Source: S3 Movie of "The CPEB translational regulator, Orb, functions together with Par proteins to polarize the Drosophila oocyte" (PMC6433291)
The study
The authors reduce the activity of orb, which encodes a CPEB-family RNA-binding protein, in the female germline and examine the microtubules, cortical actin and polarity proteins of the oocyte during mid-oogenesis.

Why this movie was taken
It is a second example of a live egg chamber from a patronin-YFP/+; orb-mel/orb-343 female (orb-mel is a hypomorphic allele, orb-343 a null). S1 Movie is the orb-mel/+ comparison, at stage 9; S2 Movie is the first example of this mutant genotype. The exact stage is not given for this one. Green is presumably Patronin-YFP, one endogenously tagged copy of a microtubule minus-end binding protein; the paper does not say what the bright granules are. Single panel, confocal (Nikon A1), in halocarbon oil. One frame every 5 s for at least 2 min, according to the paper (this file has 23 frames); played at 30 frames per second. No printed clock or scale bar.

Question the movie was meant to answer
How, if at all, does the oocyte cytoplasm move over about two minutes when orb activity is reduced, and with what speed and direction?

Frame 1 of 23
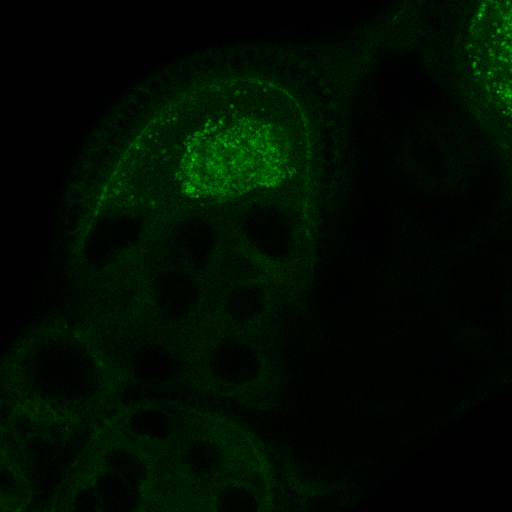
This egg chamber is a germline cyst wrapped in follicle cells: the oocyte lies at the posterior end, under a columnar epithelium, and nurse cells with large dark nuclei lie anterior to it. Nurse cells supply RNA, protein and organelles. In wild type, Patronin at the anterior and lateral cortex anchors microtubule minus ends, giving a biased network that localises polarity mRNAs. Kinesin on microtubules also drags the cytoplasm, in slow, disordered streaming at about stages 8–10A and fast, coherent streaming from about 10B, when the actin mesh that restrains it disappears. Earlier work on orb mutants described premature fast streaming, so the test here is whether granules drift weakly or circulate together.

The oocyte is already unevenly organised. Most granules are packed into a central mass whose anterior edge abuts the nurse cells, leaving a granule-poor zone toward the posterior and lateral cortex, with a few scattered near one side. Flow could have sorted them this way, but one frame cannot show motion. The granules may be yolk, by autofluorescence, or Patronin-bearing material. A thin line, presumably cortical Patronin, follows the oocyte margin and seems to continue around the posterior, where wild-type Patronin is reduced, though signal from the adjoining follicle cell surface could contribute. The sizeable nurse cells suggest mid-oogenesis, probably stage 9–10.

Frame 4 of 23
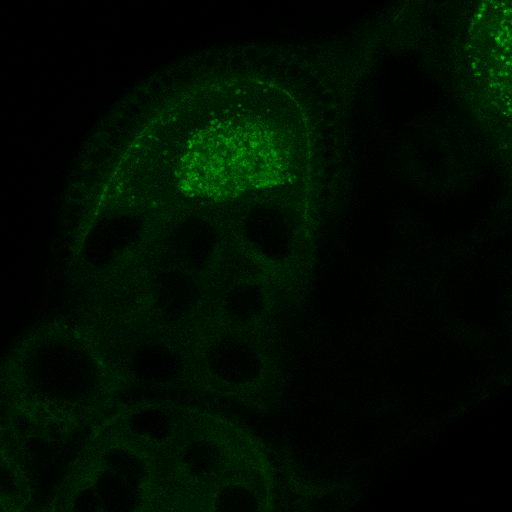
Within 15 s the oocyte's interior is already turning as one slow, closed vortex, while the cytoplasm near its cortex hardly moves. Granules on the posterior face move away from the side with scattered granules, those on the far flank move toward the nurse cells, and those along the nurse cell boundary move back toward the scattered side. The near flank drifts posteriorly, more slowly, and the centre of the mass moves least. The gap that separated a row of granules from the posterior face closes as that row is carried along and merges with the mass. The scattered lateral granules, cortical line and nurse cell nuclei stay in place, so drift of the whole egg chamber does not explain this.

If follicle cells are about 6 µm wide, the moving faces travel at roughly 0.1–0.2 µm/s. Opposite motion on opposite sides is hard to get from random stirring or a focus change, so it points to an organised flow. Kinesin on microtubules is the likely force, perhaps with drag or actin restraint holding the periphery.

In the neighbouring, granule-rich chamber, probably an older oocyte, inner granules also rearrange while several at its edge persist, but flow there may be normal for its age.

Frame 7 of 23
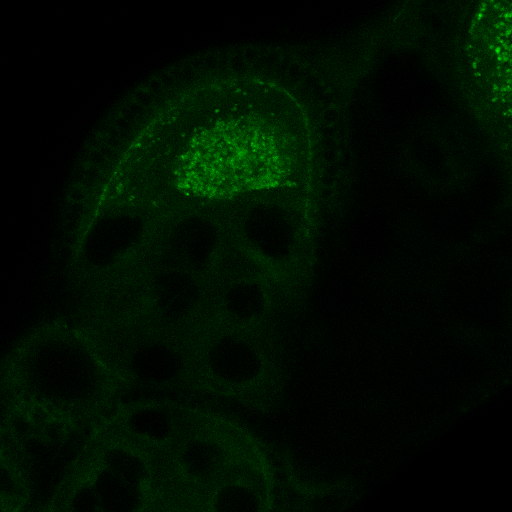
The oocyte keeps its central cytoplasm circulating in the same sense without carrying the granule mass anywhere. Over these 15 s the posterior face and the loose granules just behind it move on, away from the side with scattered granules, while the layer along the nurse cell boundary moves the opposite way and the far flank moves toward the nurse cells. Several loose granules are distinct enough to follow from frame to frame, so focus change does not explain their shift. The mass therefore turns and is sheared in place, and its outline changes as granules pass along it.

At the far anterior corner, where the flow must bend from the flank onto the nurse cell boundary, a small clump is drawn out into a thin row that reaches slightly further out. It does not yet travel along the boundary, so the bend is probably a slow spot. Granules near the lateral cortex hold position, as does the cortical line. Kinesin probably drives this circulation rather than only local mixing; the flow is directional, though far from a full turn.

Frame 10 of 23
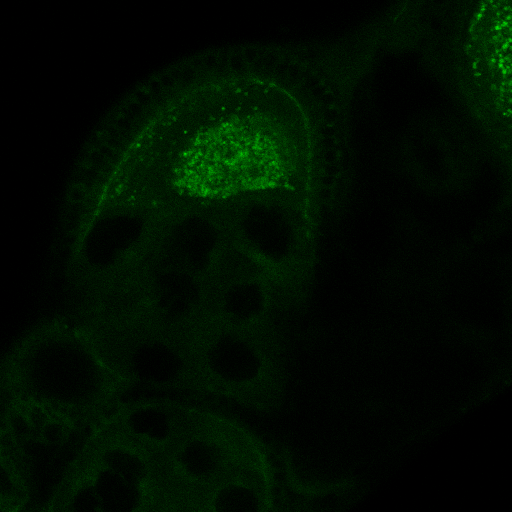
The oocyte's interior keeps turning, and individual granules now show how fast. Just posterior to the central mass, three loose granules keep roughly their spacing as they move together away from the side with scattered lateral granules. They cover about 0.2–0.25 µm/s if follicle cells are 6 µm wide, somewhat faster than the posterior face of the mass beside them. The anterior layer moves the other way at about 0.15 µm/s, the far flank moves toward the nurse cells, and the near flank moves posteriorly more slowly, so the four sides fit one circulation.

Granules nearer the posterior cortex hardly move, nor does the cortical line, so the flow is sheared between interior and periphery. In other work, slow mid-oogenesis streaming runs at about 0.02 µm/s, premature streaming in spire or cappuccino mutants at about 0.1 µm/s, and fast streaming from stage 10B at about 0.3 µm/s (PMC13648917). This flow is in the premature-to-fast range. The oocyte fills only about 40% of the germline length in this plane, below the half typical of stage 10 (PMC12171261), so it is probably too young for normal fast streaming, though the plane may mislead.

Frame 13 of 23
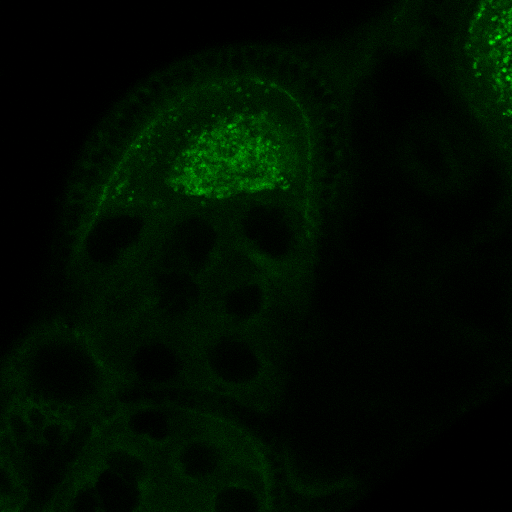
The oocyte keeps its central cytoplasm circulating in the same sense, and one granule now shows the turn itself. A small, isolated granule that appears traceable since the first frame along the posterior side rounds the far posterior shoulder and heads toward the nurse cells. Along the nurse cell boundary, the mass extends its near anterior corner toward the side with scattered granules, while the tip of the thin row at the opposite corner draws in slightly. The posterior face continues the other way at a similar speed, so the loop persists on all sides.

A granule-poor slit also appears behind the anterior row. The flow slows smoothly from the boundary toward the vortex centre across this slit, so it is more likely a gap in the packing that the shear stretches than a plane where layers slip. The posterior cortical granules and the cortical line hold position, so the edge of the flow remains sharp. Kinesin pulling along partly aligned microtubules would probably explain this; the movie does not show the microtubules or the actin mesh.

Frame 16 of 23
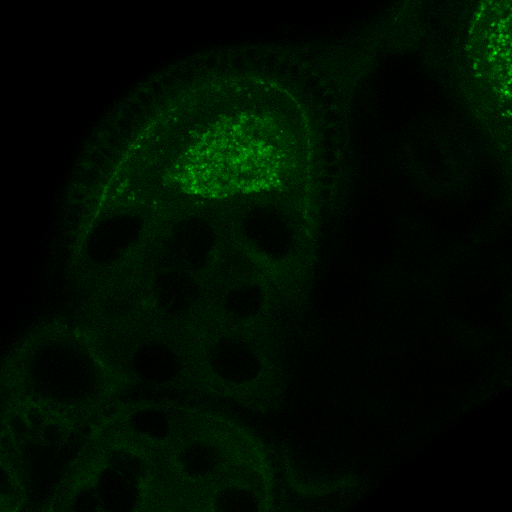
The oocyte keeps turning its central cytoplasm in the same sense, and the anterior face gives the clearest change of outline so far. At the far corner, away from the scattered lateral granules, the last few granules draw back progressively into the mass at about 0.2 µm/s, while the opposite corner sends a faint tip further along the nurse cell boundary. The flank above that tip retreats posteriorly, and the posterior shoulder on the far side fills out as granules arrive from the posterior face. The small granule that rounded this shoulder moves on down the far flank.

The slit behind the anterior row stays open near the middle of the mass and fades only at its far end, as expected if the flow carries and deforms a gap in the packing. The cortical line, nurse cell nuclei and most lateral granules hold position. Direction and speed have not changed since the start, which favours a flow organised by partly aligned microtubules over random stirring. At this rate a full circuit would take many minutes, so no granule could be expected to close one within so short a movie.

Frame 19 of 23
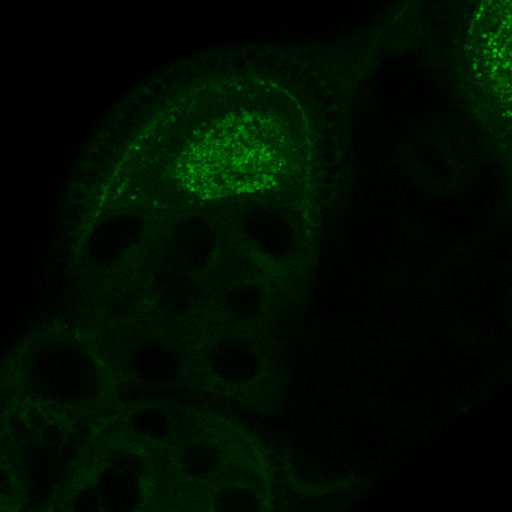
The oocyte is still turning its central cytoplasm in the same sense, and the anterior layer moves as a coherent stream. Along the nurse cell boundary, the corner away from the scattered lateral granules and the mass's most anterior bulge shift together toward the scattered side, at roughly 0.15 µm/s by the follicle cell scale. The posterior face moves the other way at a similar speed, and the far flank feeds granules toward the nurse cells slightly faster.

The granule-poor slit behind the anterior layer remains and deepens near the middle of the mass. The faint tip at the leading corner fades, and the flank there becomes rounder. Its neighbours on that flank move posteriorly, so granules are probably turning the bend there, although some may be leaving the optical plane; individual ones cannot be followed around it.

The lateral granules and the cortical line barely move, so cortical drag or residual actin probably still holds this edge while kinesin drives the interior. Together the four sides make a closed pattern of flow, even though no single granule has gone all the way round.

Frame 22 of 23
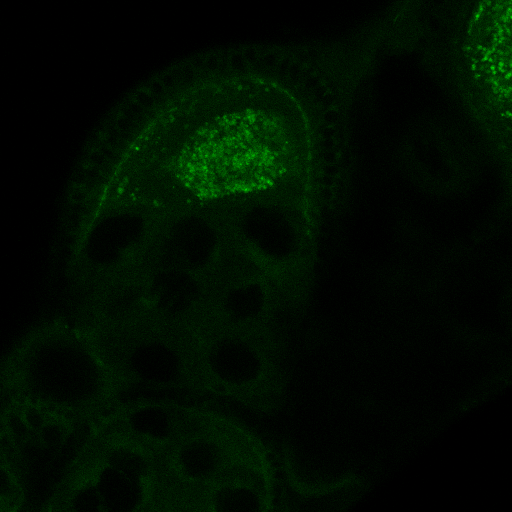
The oocyte keeps turning its central cytoplasm in the same sense, with every side of the mass taking part. Along the nurse cell boundary, the anterior layer and its bulge move further toward the scattered lateral granules, while the posterior face moves the other way and the shoulder fills out. The mass stays in place, so this is circulation within it, not transport of the whole mass. The faces still move at about 0.1–0.2 µm/s on the follicle cell scale, between the slow and fast streaming speeds reported in wild type and close to the premature streaming of actin-mesh mutants (PMC13648917).

The slit behind the anterior layer stays open. Near the lateral cortex, an elongated granule clump becomes rounder without travelling, so the periphery is not wholly rigid, or the clump is changing within the focal depth; the cortical line holds. Steady direction and speed over about 105 s suggest kinesin working on partly aligned microtubules, probably with weakened actin restraint. This is the behaviour expected of premature fast streaming if the oocyte is younger than stage 10B, as its modest size suggests, but the stage is not given.

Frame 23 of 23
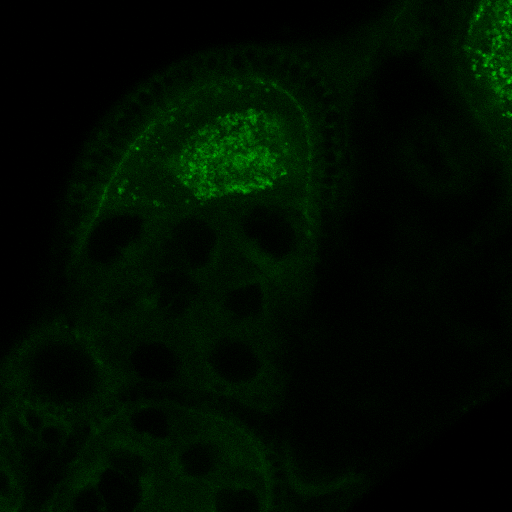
The oocyte's circulation continues unchanged through these last 5 s. The step is small, about 0.5–1 µm, but it has the same pattern as before: the posterior face moves away from the scattered granules, the far flank moves toward the nurse cells, and the anterior layer moves back toward the scattered side. The mass keeps its place, while the cortical line and the granules near the posterior cortex hold position.

Over about 110 s, the interior of this orb mutant oocyte has turned steadily in one sense through roughly 35° on average, with a nearly still centre and periphery. A full turn would take nearly 20 minutes, so the lack of a completed circuit says nothing against a vortex. Kinesin acting on partly aligned microtubules, with cortical drag or residual actin holding the edge, is a plausible explanation. The movie shows neither microtubules nor actin. The flow looks like premature fast streaming in its coherence and speed, and the oocyte is probably younger than stage 10B, but scale and stage are inferred.

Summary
Nurse cells feed the oocyte, which organises its cytoplasm with microtubules, a cortical actin mesh and kinesin. Kinesin transport along microtubules drags the cytoplasm, while actin restrains it. The movie shows only the resulting granule movement, in this orb mutant oocyte.

At 0 s the granules form a dense mass against the nurse cells, with a granule-poor zone toward the posterior and lateral cortex. From the first interval to the last the interior turns as one vortex: the posterior face moves away from the side with scattered lateral granules, the far flank moves toward the nurse cells, the anterior layer moves back toward the scattered side, and the near flank moves posteriorly, more slowly. By 30 s a thin row is drawn out at the far anterior corner; between about 45 and 105 s it draws back into the mass. One small granule appears to be traceable throughout, from the posterior side around the shoulder (about 50–60 s) and down the far flank. The mass stays in place, and the cortical line and most peripheral granules barely move.

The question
Answered for this oocyte, with an inferred scale. The cytoplasm circulates steadily in one sense (clockwise with the posterior up) in all 22 intervals. The mass turns about 1.6° per 5 s, or roughly 35° in all; a full turn would take nearly 20 minutes, so no granule could complete a circuit here. If follicle cells are 6 µm wide, the faces of the mass move at about 0.1–0.2 µm/s, loose granules behind it at 0.2–0.25 µm/s, the centre below 0.1 µm/s and the lateral periphery below 0.02 µm/s. Measured and scaled the same way, the stage 9 orb-mel/+ oocyte of S1 moves at about 0.01 µm/s, up to 0.03, and the other mutant, S2, at about 0.07–0.11 µm/s in one persistent direction. Published values are about 0.02 µm/s for slow streaming, 0.1 for premature streaming in spire or cappuccino mutants and 0.3 for fast streaming (PMC13648917). The oocyte fills about 40% of the germline length, below the half typical of stage 10 (PMC12171261). The flow therefore probably is premature fast streaming, but without a stated stage, and with one control oocyte, this movie alone cannot attribute it to reduced orb.

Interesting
1. Granules stay crowded in the interior although it turns throughout. Closed streamlines would keep them inside the vortex, and uptake at the cortex may be low if they are yolk. The persistence and the vortex are fairly certain, the cause is not. Labelled yolk uptake and z-stacks, with and without kinesin inhibition, would help.

2. A cortical line continues around the posterior, where wild-type oocyte Patronin is reduced. A similar line is seen around the posterior of the orb-mel/+ oocyte in S1, and follicle cells carry Patronin apically (PMC4943857), so most of it may belong to the follicle cells. It is weak evidence for misplaced minus ends. Germline-only Patronin tagging, a membrane marker and growing plus-end (EB1) tracks would test it.

3. The vortex is off-centre and sharp-edged. On the far side it runs to within about 4 µm of the cortical line, while the corner with scattered granules is stagnant, and motion is fastest at the rim of the mass and slowest at its centre. The drive may lie along aligned microtubules near the far and posterior sides, with the core dragged along. Confidence is low to moderate, because one plane cannot show flow in depth. Live microtubule and actin markers in a z-stack would test it. The slit behind the anterior layer needs no slipping layers, since speed changes smoothly across it.

